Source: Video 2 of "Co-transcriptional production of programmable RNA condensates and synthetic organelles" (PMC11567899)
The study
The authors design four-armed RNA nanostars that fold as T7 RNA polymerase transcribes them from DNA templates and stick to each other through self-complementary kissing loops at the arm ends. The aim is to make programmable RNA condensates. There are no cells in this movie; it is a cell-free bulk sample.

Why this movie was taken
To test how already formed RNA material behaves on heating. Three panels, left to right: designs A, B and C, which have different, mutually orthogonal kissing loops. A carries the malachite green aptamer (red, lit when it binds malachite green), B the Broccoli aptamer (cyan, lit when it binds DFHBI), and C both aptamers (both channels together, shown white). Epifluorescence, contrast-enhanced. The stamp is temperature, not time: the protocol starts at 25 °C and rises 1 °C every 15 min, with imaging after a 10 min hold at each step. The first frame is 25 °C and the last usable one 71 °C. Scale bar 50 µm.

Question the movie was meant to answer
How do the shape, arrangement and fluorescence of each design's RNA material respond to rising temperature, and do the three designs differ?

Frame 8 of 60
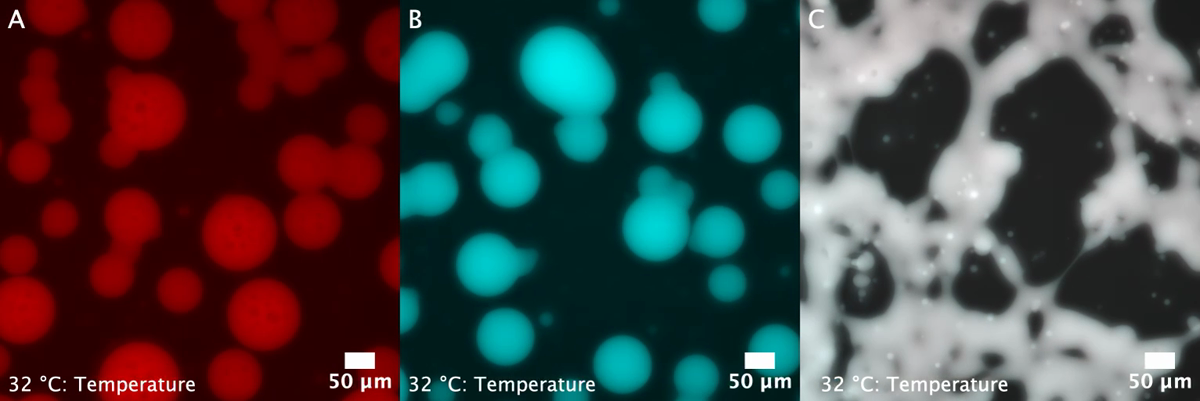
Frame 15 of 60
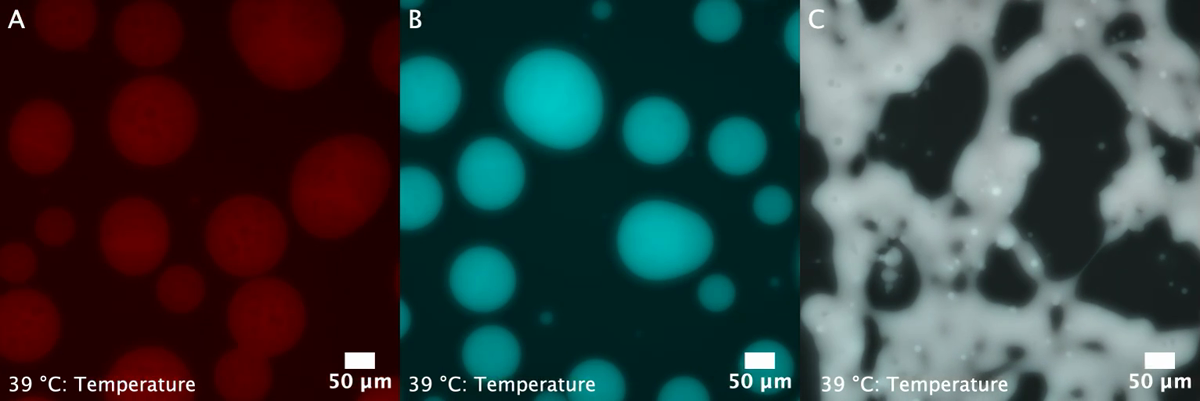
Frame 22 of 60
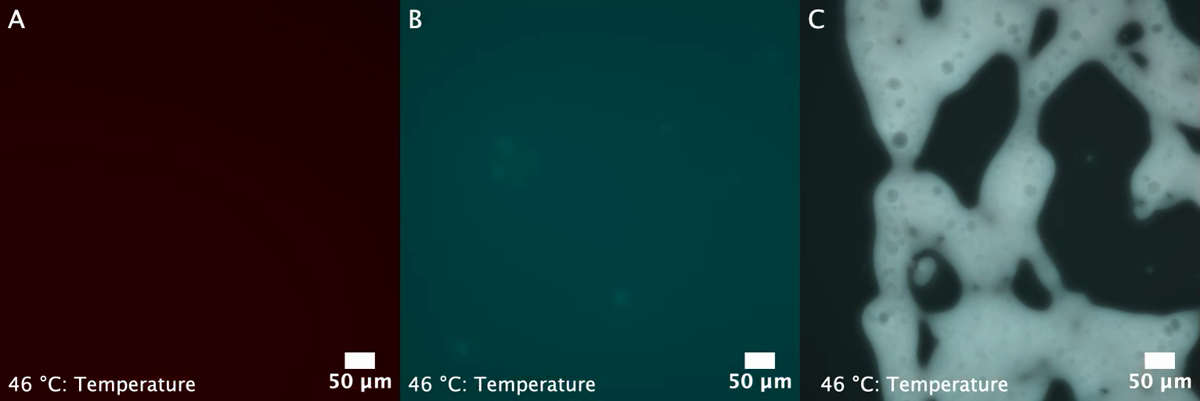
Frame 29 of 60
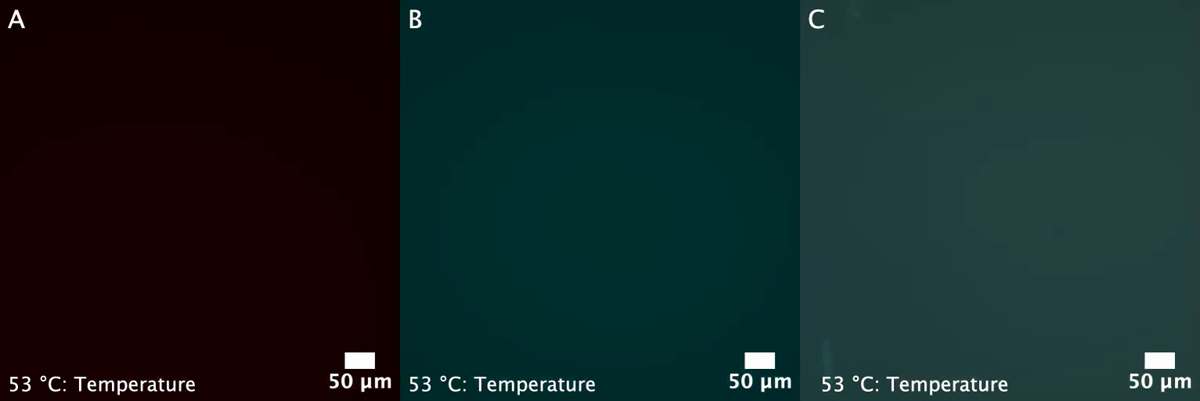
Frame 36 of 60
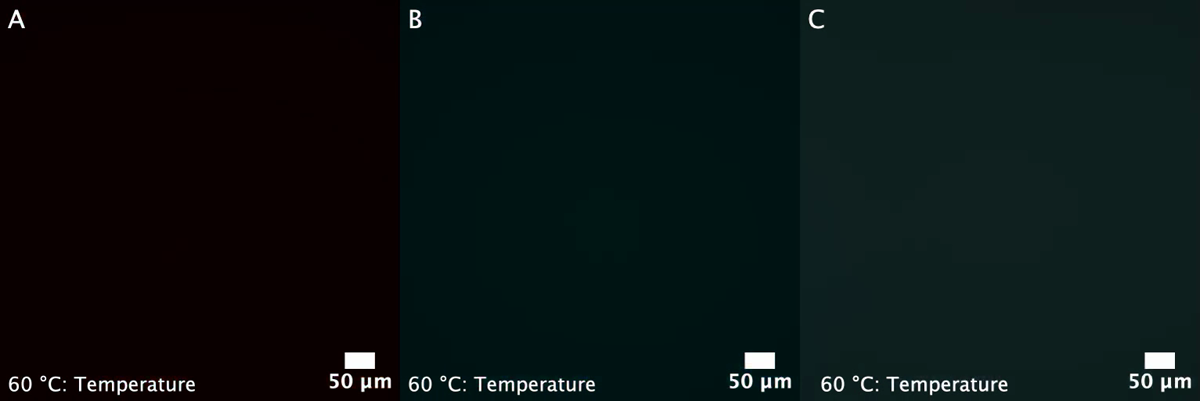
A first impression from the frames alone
Condensates turn into a foam and swell just before dissolving; in C the swelling reverses capillary thinning. Seen: B droplets fill with round RNA-poor cells at 42–43 °C and widen. C becomes a foam at 48–49 °C with RNA-rich walls. C's narrow neck by the free edge thins until about 46 °C, then thickens again, while the large void next to it shrinks. So the same material first contracts and then expands before it disperses. Inference: on heating, the dense phase holds more RNA than its new equilibrium concentration, so dilute phase nucleates throughout it instead of only dissolving from the surface. This route would turn a solid-looking RNA body into a transient open-celled or closed-cell foam within one or two degrees.

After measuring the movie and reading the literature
Heated RNA droplets swell into foam, then dissolve
Just before they melt, artificial RNA condensates fill with RNA-poor holes and widen, and bridges in a branching RNA network thicken; the authors already report the holes and the swelling, while the physical cause is untested and is probably not the simple one the first reader proposed.

RNA nanostars hold together by kissing loops that loosen on heating. The finding claims that the condensates foam and swell just before dispersing, and that in C this reverses capillary thinning. True volume, ramp rate and RNA integrity could not be tested; there is one thermal movie with one field per design.

Part of the claim fails. The C neck it names stays 19-20 px wide from 40 to 45 °C and only then thickens to 36 px at 49 °C. Its apparent thinning is a neighbouring strand disappearing. The left void was shrinking all along and merely speeds up. Thinning followed by thickening holds for 1 of 2 bridges: 25.1 to 21.4 to 28.8 px. Both thicken.

The foam is real in 3 of 3 designs. B goes from 0 detected holes to 79 between 39 and 43 °C; A and C rise to 106 and 234. Order follows the melting temperatures, 43, 45 and 50 °C. Nothing remains after melting, against gas. C's foam lasts about four steps, roughly an hour.

Widening is seen in 6 of 6 B drops, by 10-16 %, two of them touching neighbours, and in 3 of 4 A drops, by 6-8 %. Swelling in volume is inferred. Corrected fluorescence falls to 0.67-0.81 in 4 of 4 B drops as they widen, suggesting RNA leaves meanwhile.

The mechanism offered is doubtful. If heating lowers the equilibrium dense concentration, an over-concentrated dense phase should absorb water; nucleating dilute phase would concentrate the rest. Poly-rA inclusions form on cooling and vanish on heating. Trapped damaged or unbound RNA is one alternative: at 30 °C A goes from 0 holes at 25 h to 108 at 48.5 h, which the authors ascribe to damage, and trapped fragments swell DNA-nanostar drops. Against it, B stays nearly hole-free at 30 °C and Video 3 shows few holes at 42 h. It is untested.

The source already says 'Condensates first appear to swell, as indicated by the formation of holes/bubbles, and then disassemble', with a plotted chord-length rise; Fig. S9 is the same series, unenhanced, and Fig. S5 shows isothermal holes in A. What remains is one bridge's reversal, C's two hole generations and an open question of cause. Low to moderate interest.

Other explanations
1. First reader's mechanism (dense phase above its new equilibrium concentration, so dilute phase nucleates in it). FOR: holes are internal and numerous. AGAINST: in a one-solute system that melts on heating, an over-concentrated dense phase lies outside the two-phase region; it should absorb water, and nucleating dilute phase would concentrate the rest (standard theory, inference). Poly-rA/PEG condensates lose RNA and lose their trapped droplets on heating and regain them on cooling; poly-rA voids form on cooling. 0.12 as stated.
2. Heat-driven demixing of another component (Mg2+/RNA association, partly unfolded arms, dye). FOR: RNA with divalent ions can have a lower critical temperature (abstract only). AGAINST: non-sticky controls suggest cation-driven condensation is not dominant. Untested at 40-50 °C. 0.23.
3. Uneven water entry opening a viscoelastic network. FOR: C is gel-like; covalent label shows no recovery in A or B. AGAINST: early holes are round. 0.17.
4. Gas bubbles. AGAINST: nothing remains after melting; order follows RNA design. 0.03.
5. Flattening, spreading or focus change as sole cause of the widening. FOR: widefield, projected area only; B blurs at 45 °C. AGAINST: edges sharp at 42-43 °C; widening accompanies hole growth. 0.15; not excluded.
(1-3 and the preferred drive compete; 4 and 5 concern whether the holes or the widening are what they seem.)

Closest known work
Nearest: PMC11567899 (source, opened) reports the holes, swelling and disassembly. What is left as new is only bridge geometry, two hole generations in C, and the question of mechanism.
PMC10275875 (opened, passages): DNA-nanostar drops cut by enzyme; vacuoles grow and the drop swells from trapped fragments. Same: nanostar liquid, vacuoles with swelling. Differs: enzyme, not heat.
PMC13680278 (opened, passages): RNA kissing-loop drops with mutant RNA form lasting vacuoles at constant temperature; notes temperature change is known to induce vacuoles. Differs: not heated.
PMC9908939 (opened, passages): poly-rA/PEG trapped droplets form on cooling, vanish on heating. Differs: opposite direction.
PMC13159163 (opened, passages): void nucleation in poly-rA on cooling. Differs: opposite direction.
PMC12887606 (opened, passages): ribozyme-cut RNA nanostar drops shrink with transient vacuoles. Differs: cleavage.
PMC11289419 (opened, passages): three-arm RNA nanostar condensates; no heat-foam in passages found.
PMC11785085 (abstract listing only): RNA lower critical temperatures with divalent ions.

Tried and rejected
Whole-panel spot counts in C before 46 °C include true voids and out-of-focus gaps; only the rise from 46 °C is used. Whole-panel texture in C was uninformative. Half-maximum diameters follow brightness, and for A two merged drops appear to shrink or stay flat while rounding (74.5 -> 69.2 px, 74.8 -> 73.8 px); gradient edges were used instead. The 50 % level fails for bridges at 49 °C because foam cells merge with voids; 35 % and gradient used; the 50 °C value of the second bridge (16 px) is unreliable for the same reason. Whether small drops foam first is undecided: thick drops hide holes in widefield. C's large void touches the border and was not used. Searches for DNA-droplet bubbling near the phase boundary and heated coacervate vacuoles found nothing closer.

